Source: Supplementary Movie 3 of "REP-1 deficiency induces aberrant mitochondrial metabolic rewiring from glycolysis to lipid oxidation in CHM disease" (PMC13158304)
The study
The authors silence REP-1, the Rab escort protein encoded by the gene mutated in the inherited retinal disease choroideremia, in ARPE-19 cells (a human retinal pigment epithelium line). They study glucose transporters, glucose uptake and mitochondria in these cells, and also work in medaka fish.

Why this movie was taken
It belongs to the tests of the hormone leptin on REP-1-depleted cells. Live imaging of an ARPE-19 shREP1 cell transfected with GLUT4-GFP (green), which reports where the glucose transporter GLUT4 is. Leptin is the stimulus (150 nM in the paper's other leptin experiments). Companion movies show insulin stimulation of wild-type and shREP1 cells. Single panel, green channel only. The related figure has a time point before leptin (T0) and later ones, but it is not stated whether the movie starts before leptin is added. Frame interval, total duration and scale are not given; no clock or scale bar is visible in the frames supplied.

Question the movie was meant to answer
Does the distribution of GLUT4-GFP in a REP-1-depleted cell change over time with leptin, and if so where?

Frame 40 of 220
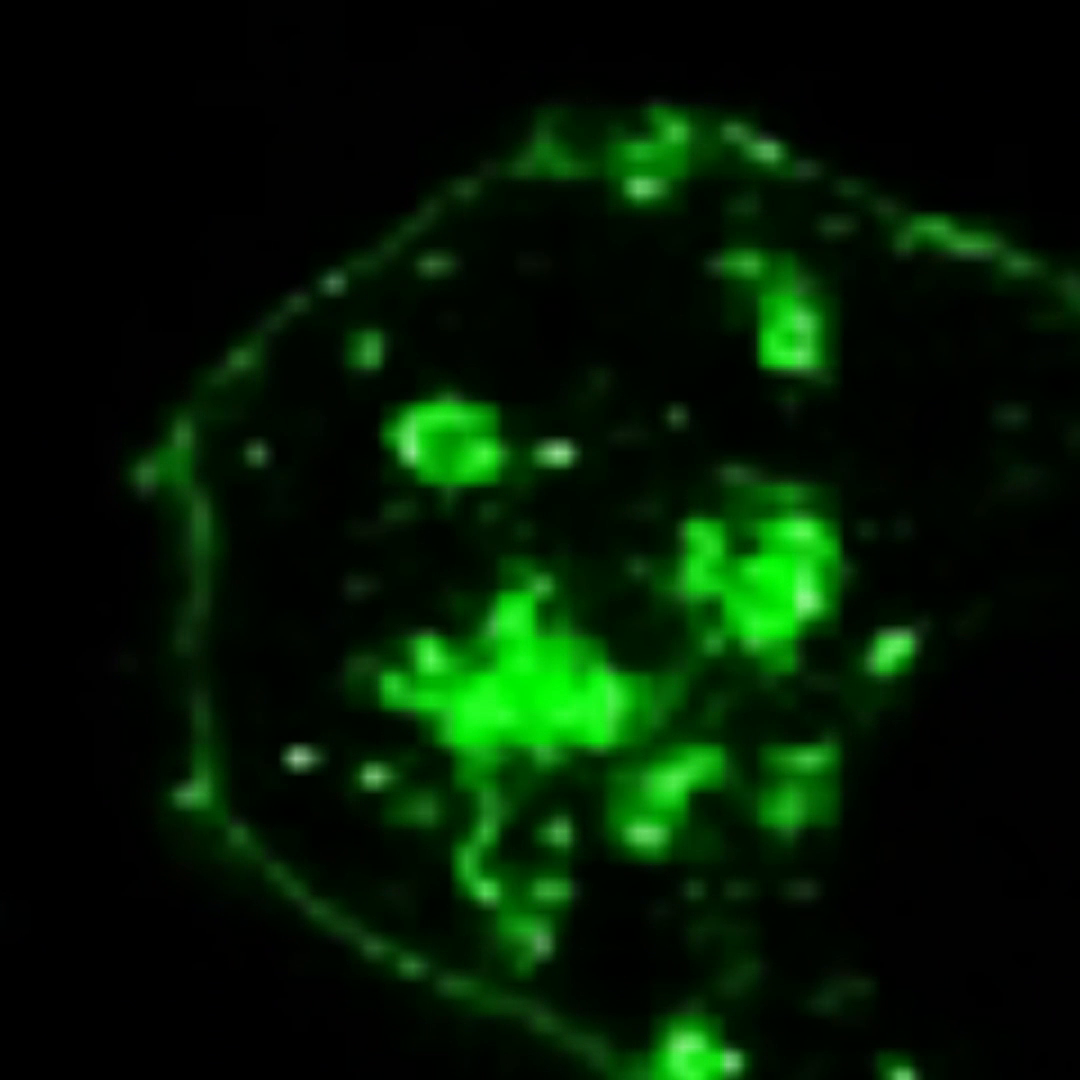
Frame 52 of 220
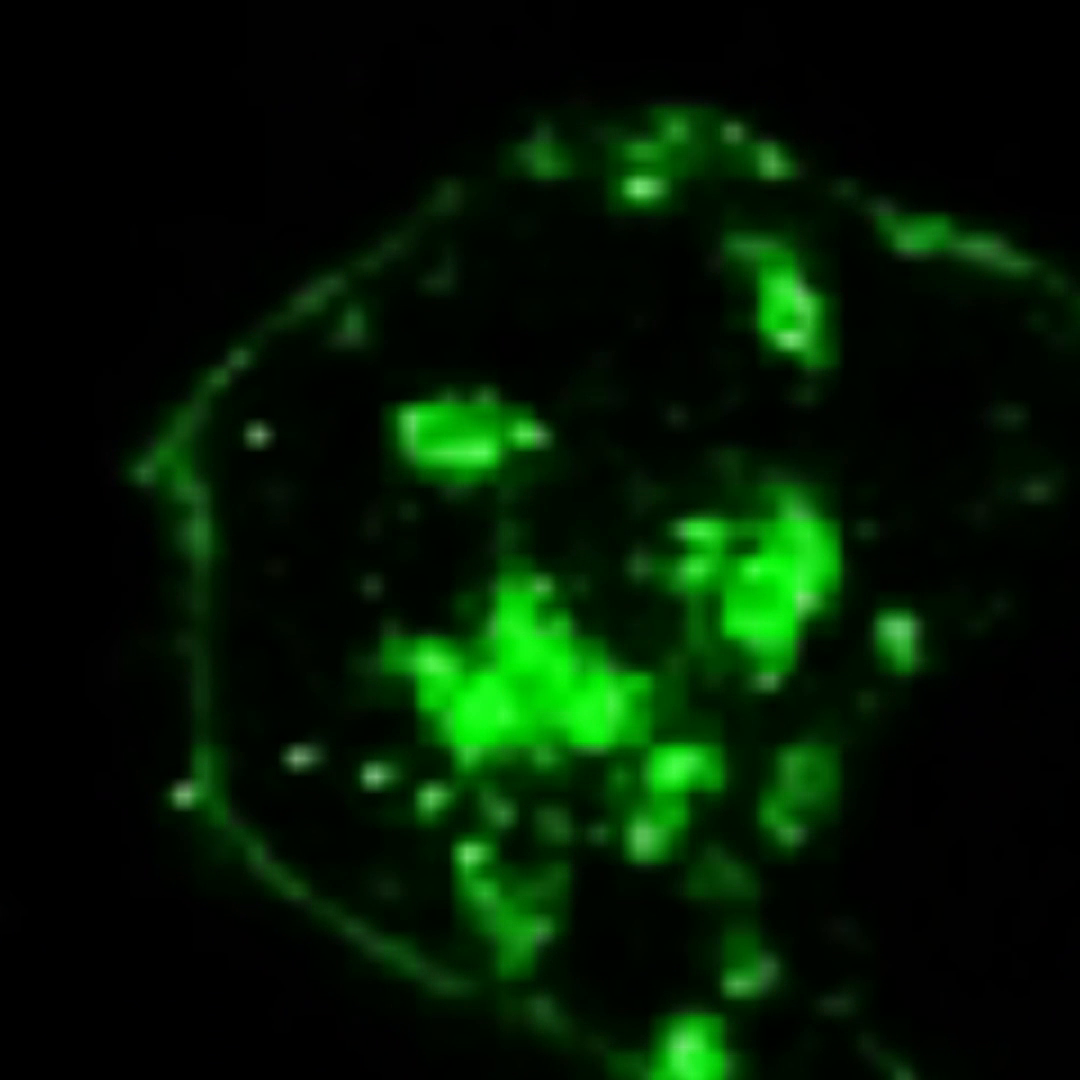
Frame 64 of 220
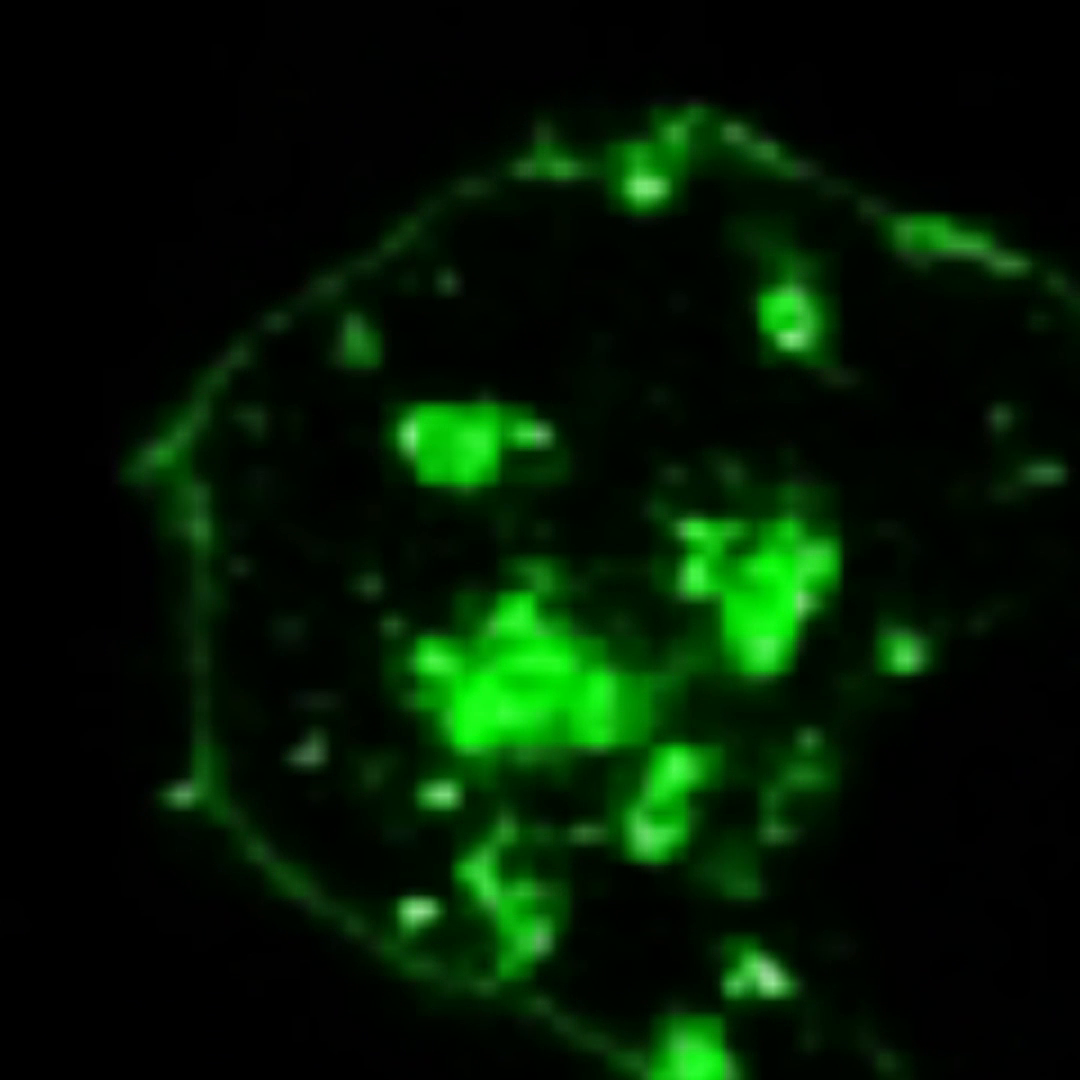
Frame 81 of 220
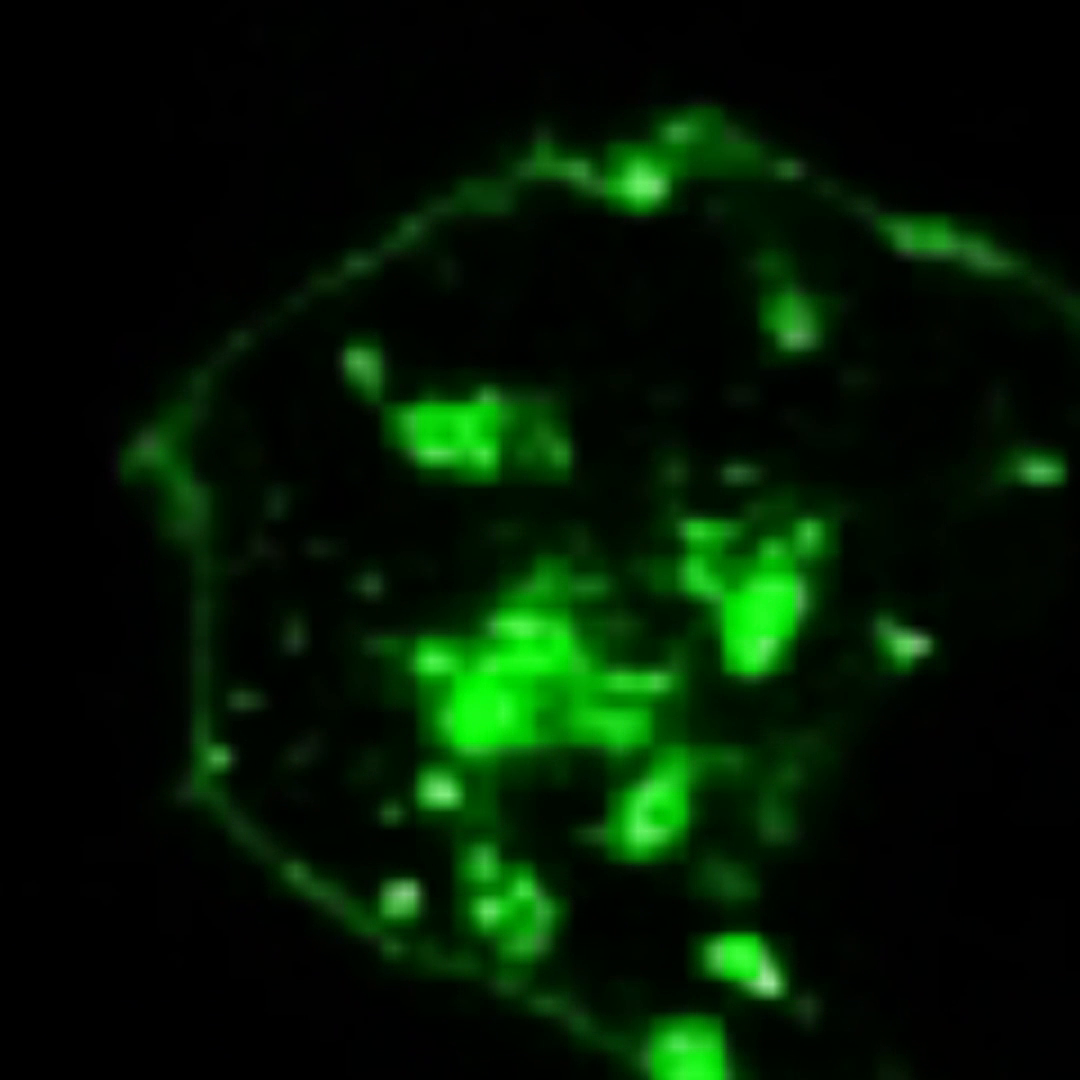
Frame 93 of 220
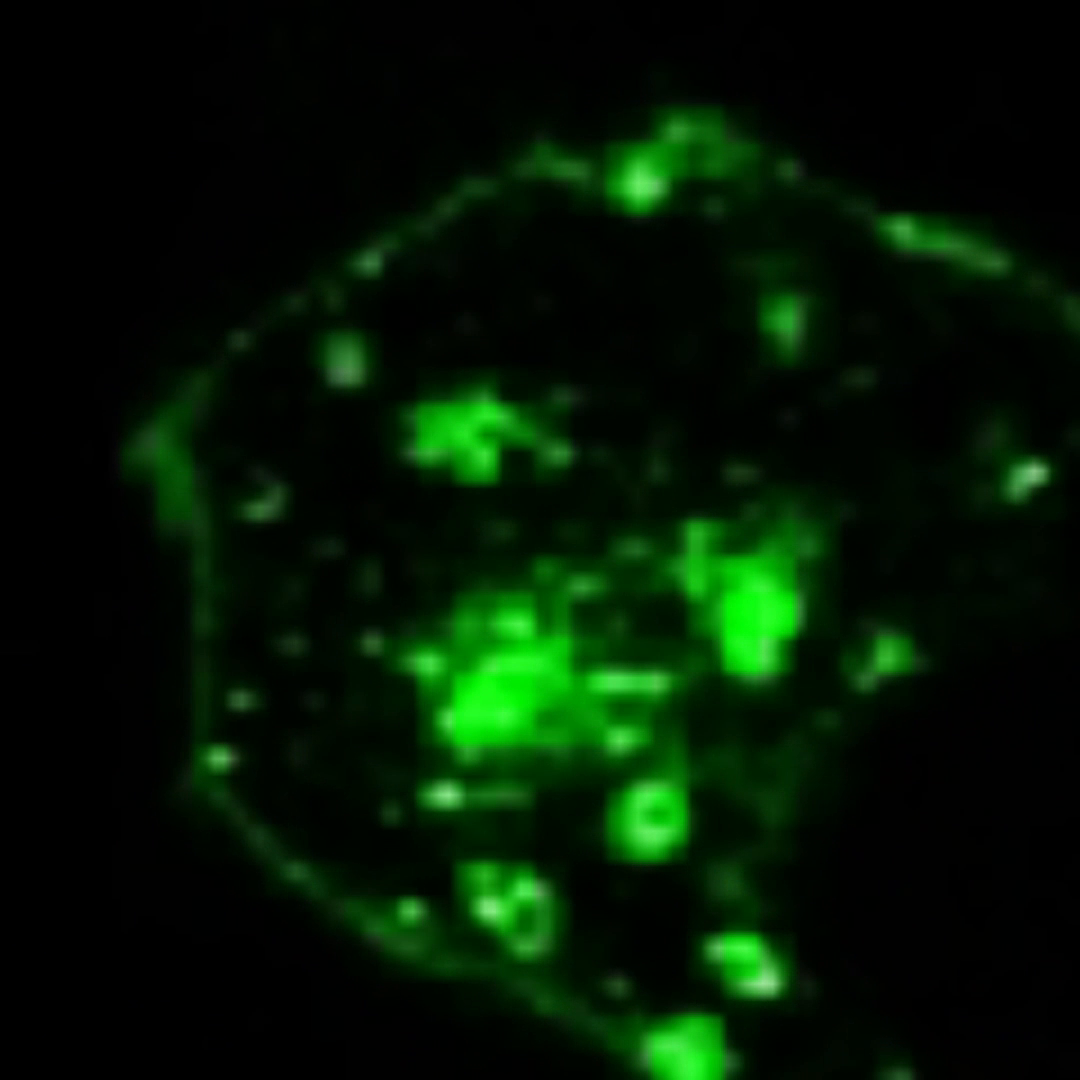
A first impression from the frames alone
A vesicle waiting below the flank may move to the membrane only after an endosomal tubule reaches it. A punctum lies inside the upper flank in many images from about frame 40 to 94 and fades by 101. At 106-107 a tubule from the compact endosome ends where it had been. At 113 the tubule is gone and a bright punctum sits at the membrane just beyond, where a structure stays to the end. One reading is handover: the tubule contacts or loads a parked vesicle, which then docks and stays without obvious fusion. This differs from simple budding of a new carrier. Identity across the abrupt image steps is not proven.

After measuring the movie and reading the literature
GLUT4 spot reaches membrane after endosome tubule contact
Once, in one leptin-treated REP-1-depleted cell, a glucose-transporter-carrying spot that sat for many images inside the cell edge looked joined to an endosome by a thin tubule and was gone in the next image, when a similarly bright spot appeared at the edge and stayed; whether it is the same spot, and whether the contact mattered, is untested.

What is missing comes first. This is one event, in one cell, in one movie. No image exists between contact and arrival, depth was not recorded, and there is no leptin WT or untreated shREP1 movie. Cause cannot be tested.

What is seen: in a leptin-treated, REP-1-depleted ARPE-19 cell, a GLUT4-GFP spot lies below the upper-left membrane in most images from f40 to f106, nearly absent at f47 and dim at f100. At f106 a thin curved tubule runs from the compact endosome to a bright tip in the same area. In the next image that area is empty, and a bright spot sits at the membrane about 62 px away, where the site was dim in 19 of 19 earlier images and bright in 19 of 19 later ones. The 220 frames are only about 38 distinct images, so the tubule is a single image.

That the two spots are one carrier is my favoured inference, at about 55%. The brightness matches (185-219 at the plateau, 214 on arrival) and the field does not jump. Against it, shuffling event times gives about a 20% chance of at least one such swap in this movie, although about 1% for this pair, and the a check detector recovered it in only one of three settings.

The waiting-then-handover reading is weaker. A weak possible link at f81 did not lead to departure for at least four further images. The link score at f106 is not rare: 37.5% of 104 comparison spots near bright bodies score as high, so the case rests on the visible tubule shape. Brightness does not exceed the plateau afterwards, though it rises from the f106 tip alone (137 to 214), and the endosome shows no loss at that step. A swollen tubule end that broke off explains the images as well. Docking and clustered fusion look alike with this label.

In the two insulin movies I found 0 of 2 with the sequence; the WT movie shows a spot reaching the membrane corner with no visible tubule. This shows only that one such approach had no tubule visible in plane.

Fig. 5E contains the tubule and flank spot outside its marked box, without comment; Fig. 1 and Supplementary Fig. 1 do not show them. Kiss-and-run at tubular endosomes is known (PMC9359993), as is fusion of static GLUT4 vesicles with endosomes (PMC9010770). What remains is one unproven example of a known kind; true handover is about 8% likely.

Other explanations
1. Handover (tubule loads or releases a separate parked vesicle), about 8%, part of the best reading. For: contact image directly before departure; flux rises from the f106 tip (137) to 214. Against: plateau was already 185-219; no endosome loss at that step (1596, 1589); earlier weak link without departure; link score common among neighbours.
2. Ordinary budding of a tubule end, about 30%, part of the best reading. For: bulbous tip, weak links at f81 and f100. Against: clear gaps in 9 of 11 earlier images, unless the neck was out of plane.
3. Different objects, about 40%: membrane spot from another depth, lateral gathering or a fold, while the spot left the plane or the tubule retracted. For: spot left view at f47; older membrane spot 45 px away; movie-wide chance of such a swap about 20%. Against: flux match, same step, older spot stays, no field shift.
4. Drift, splice or bleaching, under 5%: no field jump; repeated frames affect timing only.

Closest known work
Nearest opened: PMC9359993 (passages): FERARI-dependent kiss-and-run of Rab5, Rab10 and Rab11 vesicles at tubular SNX1 sorting endosomes, in worms and mammalian cells, with cargo flow inferred from vesicle brightness. Same: vesicle, tubular endosome, contact, departure. Differs: not GLUT4, not REP-1 depletion or leptin; arrival at the plasma membrane was not seen in the passages I read. Left as new: at most one GLUT4 example in such a cell with a later membrane spot, contact and identity unproven.
PMC9010770 (opened, passages): insulin triggers fusion of static GLUT4 vesicles with transferrin-receptor endosomes before GLUT4 is liberated. Cargo goes from vesicle to endosome, opposite to the proposed handover.
PMC10511057 (opened, passages): RAB4B/MON2 recycling endosomes approach, touch and leave SNX3 endosomes; different cargo.
Not opened, abstracts only: PMC3423385 (GLUT4 fusion sites and microtubules), PMC10600063 (stationary GLUT4 clusters at the membrane), PMC8353527 (scission of recycling tubules).

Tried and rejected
Fixed-box photometry of the parked site after f112 was contaminated by the membrane, so small fixed discs were used. Local flank registration gave (-31,21) px, dominated by the new spot, and was rejected for the whole-field value. The white tint as an identity label was rejected because it follows local contrast. The link score as proof of a tubule was rejected: 37.5% of 104 comparison spots score as high. The 1% chance figure was kept only for this pair: the movie-wide shuffle gives about 20%, and two of three settings missed this pair, one of them returning two other pairs and one none. Compact-endosome brightness falls between f81 and f89 but not at the swap, so gives no donor signal. No physical distance was computed.

